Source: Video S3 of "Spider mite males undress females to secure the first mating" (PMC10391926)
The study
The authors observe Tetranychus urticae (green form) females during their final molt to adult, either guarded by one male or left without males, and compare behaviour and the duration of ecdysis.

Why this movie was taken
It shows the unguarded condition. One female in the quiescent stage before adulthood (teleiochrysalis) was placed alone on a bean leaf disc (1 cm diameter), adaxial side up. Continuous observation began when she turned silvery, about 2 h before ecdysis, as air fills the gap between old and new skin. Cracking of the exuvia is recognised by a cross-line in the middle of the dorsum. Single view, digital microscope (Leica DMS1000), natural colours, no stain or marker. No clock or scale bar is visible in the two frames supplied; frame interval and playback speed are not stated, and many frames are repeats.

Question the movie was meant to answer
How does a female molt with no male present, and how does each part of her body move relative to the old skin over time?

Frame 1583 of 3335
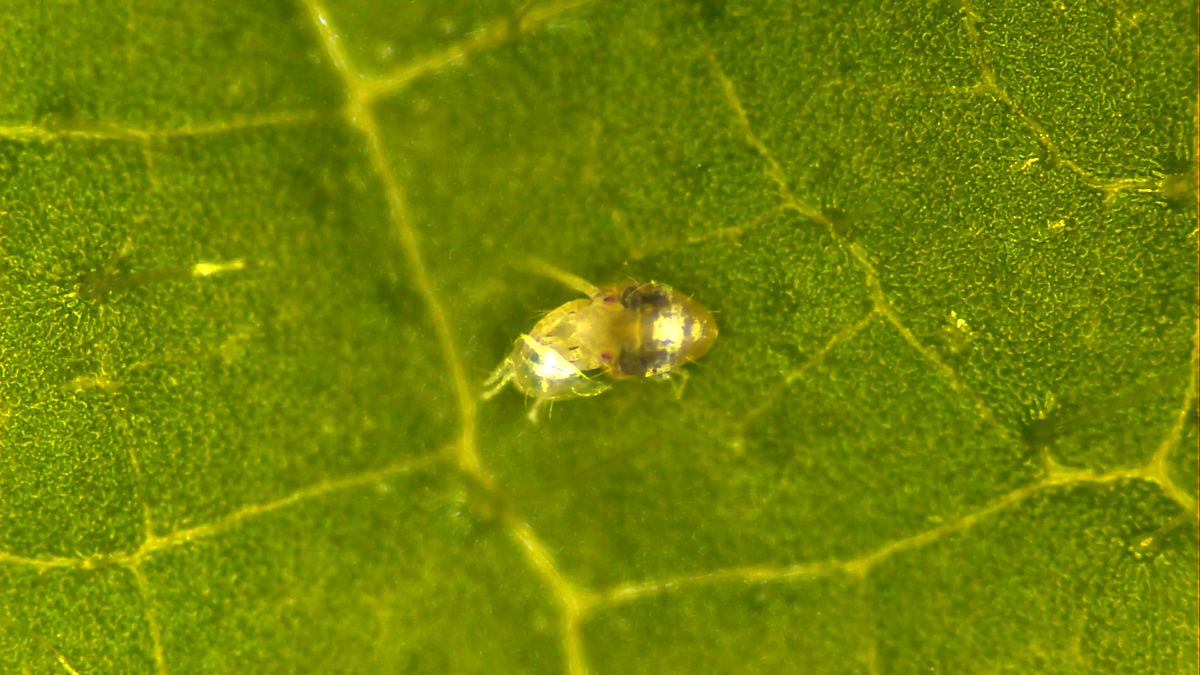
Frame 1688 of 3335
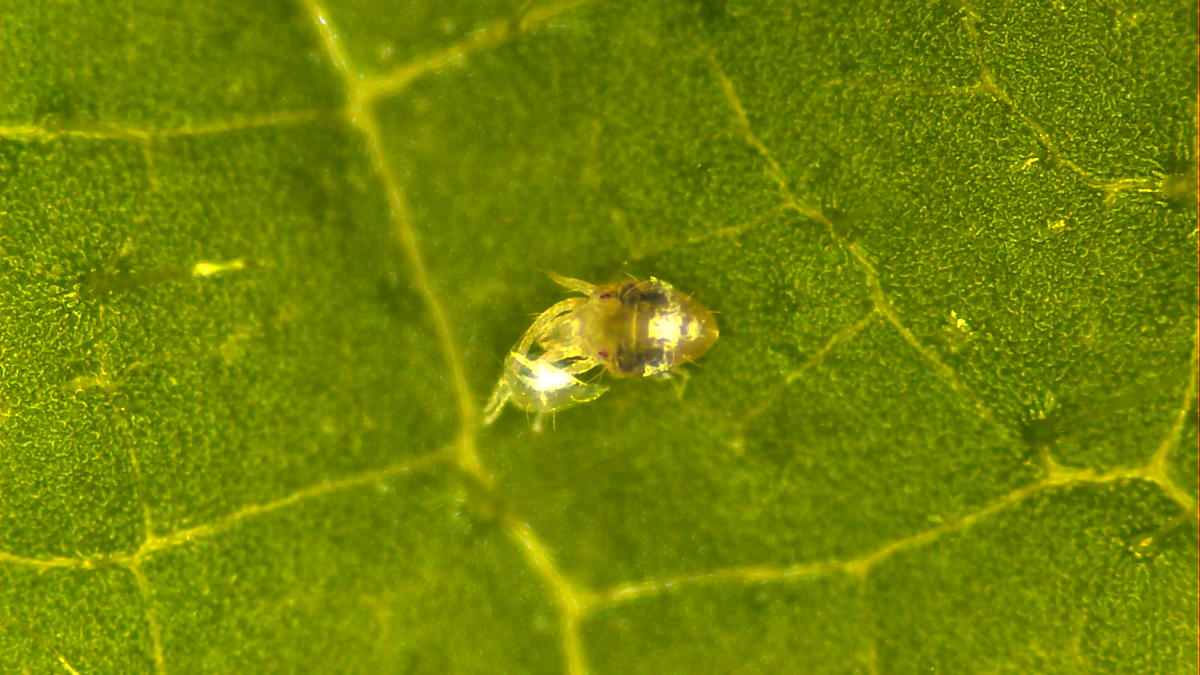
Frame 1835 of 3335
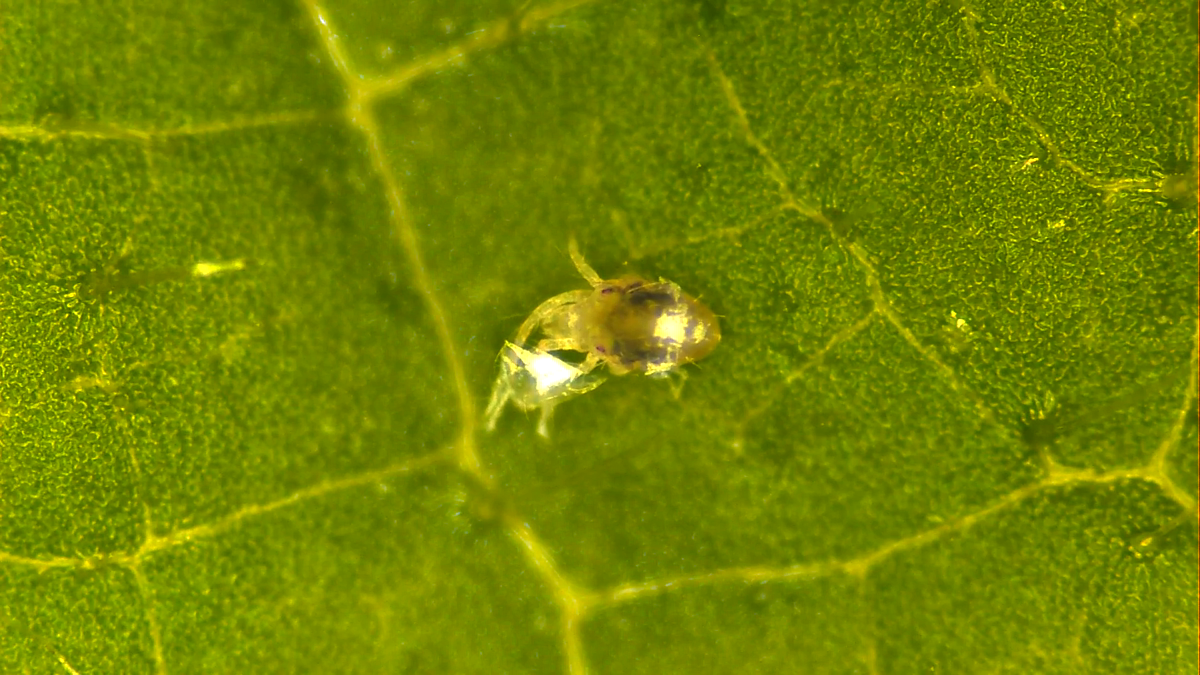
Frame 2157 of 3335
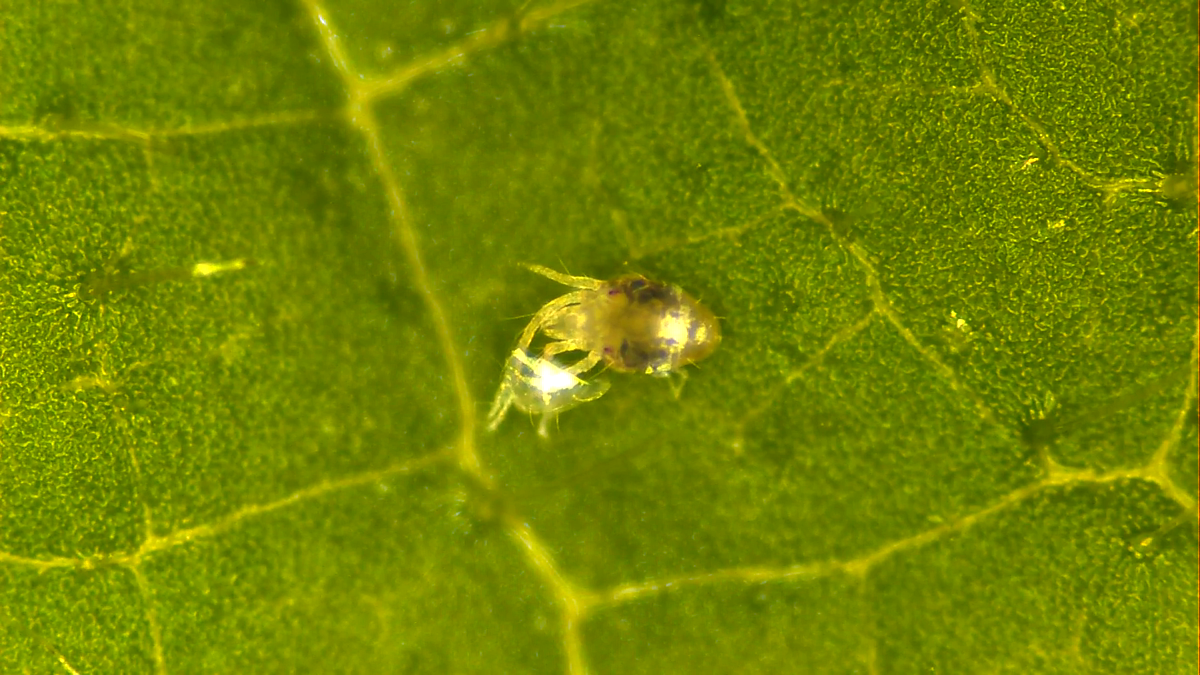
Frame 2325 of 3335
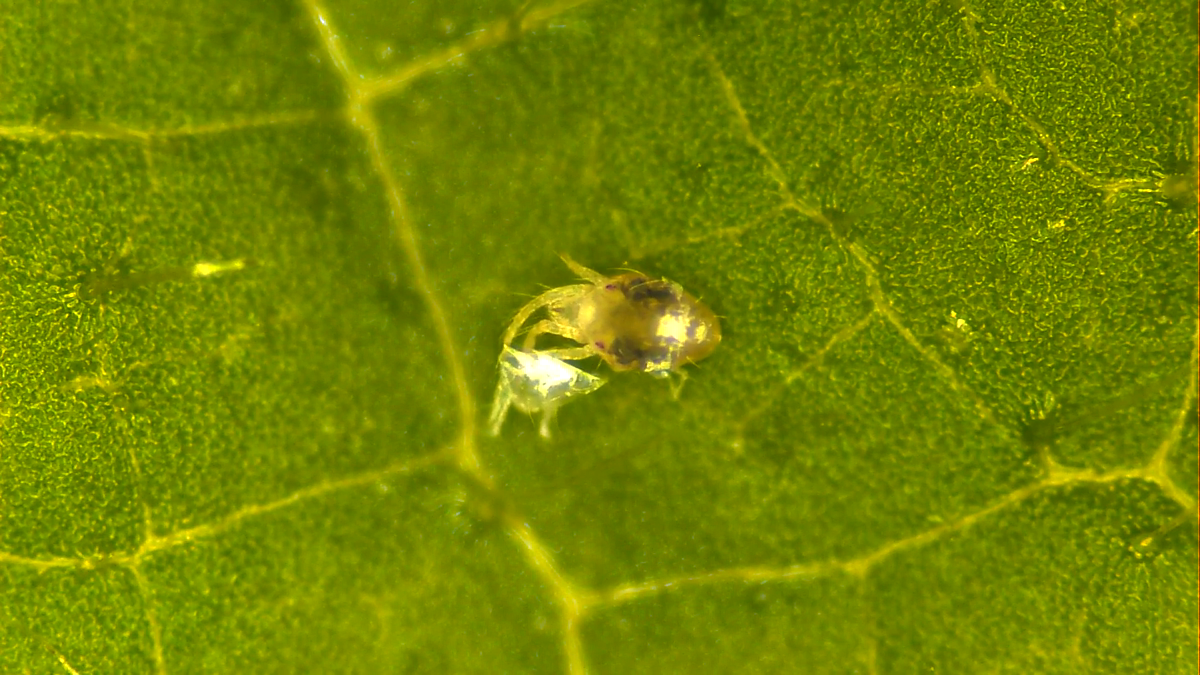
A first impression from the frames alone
Unguarded female sheds the front half completely before the hindbody starts to leave the rear skin. Seen: all four front legs leave the shell and it lies loose beside her while the silvery rear skin stays on; only from about frame 2990 do the eyes and gut patches advance relative to a fixed hind tip. The earlier summary says guarded females in the two companion movies show the opposite order, with the hindbody bare and the front shell still on; those movies are not shown here. Inference: a male pulling on the rear skin could change the sequence as well as the duration, so that the female has one end open while she works on the other.

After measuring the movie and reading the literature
Lone mite female sheds the front skin first
In the one film of a spider mite female molting alone she frees her front half before her rear half, while in two of two films of guarded females the rear is bared first, a contrast the source paper already states in words.

The films cannot test cause: no male was removed and no skin was pulled by hand. They show order only, in one lone female and two guarded ones.

The lone female splits her old skin across the back and sheds it in two pieces, front first (1 of 1). The front shell gapes by frame 1585. The last looped front leg is still inside it at frame 2503 and out at 2515, and four front legs are out at 2689, while the rear is still in silvery skin. Later the hindbody withdraws and leaves an empty pocket at the rear tip. The rear edge of her body stays at 260-263 px in sampled frames up to 2689, apart from a dip at 1429-1681, then falls to about 256 at 2773 and 235 at 3277. The leaf drifts at most 0.1 px.

Some measurements cut against a clean picture. The head and rear edge begin small forward shifts before the reader's frame 2990. A window over the hind leg case shifts up to 6 px, and the tip window may be pinned by leaf texture. The eye track is partly unreliable. None of this reverses the order, since the withdrawal is about 27 px. The end of the movie, where she seems dressed again, reuses early frames; full exit from the rear skin is not shown.

Both guarded females show the reverse (2 of 2). The bare hindbody emerges beside the male while the front shell and leg cases stay on. Neither film shows the front shell coming off: the first jumps back to early frames at 3613, and the second ends with it still on.

The best explanation is that the male's pulling on the rear skin reverses the order. This is inference, backed by the authors' direct observation of pulling. Male presence or drumming might contribute, and three films alone could not exclude individual variation.

The finding is not new. The source paper says guarded females, in all but one observed case, first shed the posterior part with the male's help, whereas unguarded females, in all observed cases, first pulled out of the anterior part, citing these videos. Figure 1 plots durations only, and the graphical abstract shows earlier eclosion. Passages read in two related T. urticae papers do not give the order, and five searches returned no other account.

What is left is frame-level timing in one female: most of the hindbody withdrawal follows freeing of the front legs. Without a clock, a second lone female or a manipulation, that is weak.

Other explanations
(1) Individual variation rather than a male effect: cannot be excluded from 1 versus 2 movies alone; against, the authors' larger sample, although it has one guarded exception; about 4%. (2) Male drumming or presence changes the female's own motor sequence without pulling: untested; against, the male stays attached at the bared hind end and the authors saw pulling; about 8% as main cause. (3) Splice artefact: excluded for the main movie's order, the large jump is at frame 3301, after the event. (4) Tilt, foreshortening or movement of the rear skin itself: may explain the dip at 1429-1681 and part of the small early shifts; the hind-leg window moves up to 6 px, but an empty skin pocket is plain at the end.

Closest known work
PMC10391926 (opened): the source paper, same order difference and same cause; left as new is only frame-level timing in one female. PMC3742417 (opened by keyword passages): guarding male phenotypes of T. urticae on video, males active at emergence; the passages returned do not give the order of shedding. PMC5513254 (opened by keyword passages): age-dependent male tactics; nothing on order in the passages returned. PMC4660273 (not opened; abstract opening only): male spiders mate with moulting females; related timing tactic.

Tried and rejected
Automatic eye detection by red-minus-green threshold picked scattered blobs; a second tracker crashed on NaN; a third worked partly, so the order rests on the hindbody edge and on viewing. Rear-skin registration did not cleanly show a fixed skin: up to 6.0 px at the hind leg case, and a tip window that leaf texture may pin. The idea that the last frames show a new or re-clothed animal was rejected: they are re-used early frames. Five searches returned no other paper whose title or abstract opening describes shedding order in spider mites.

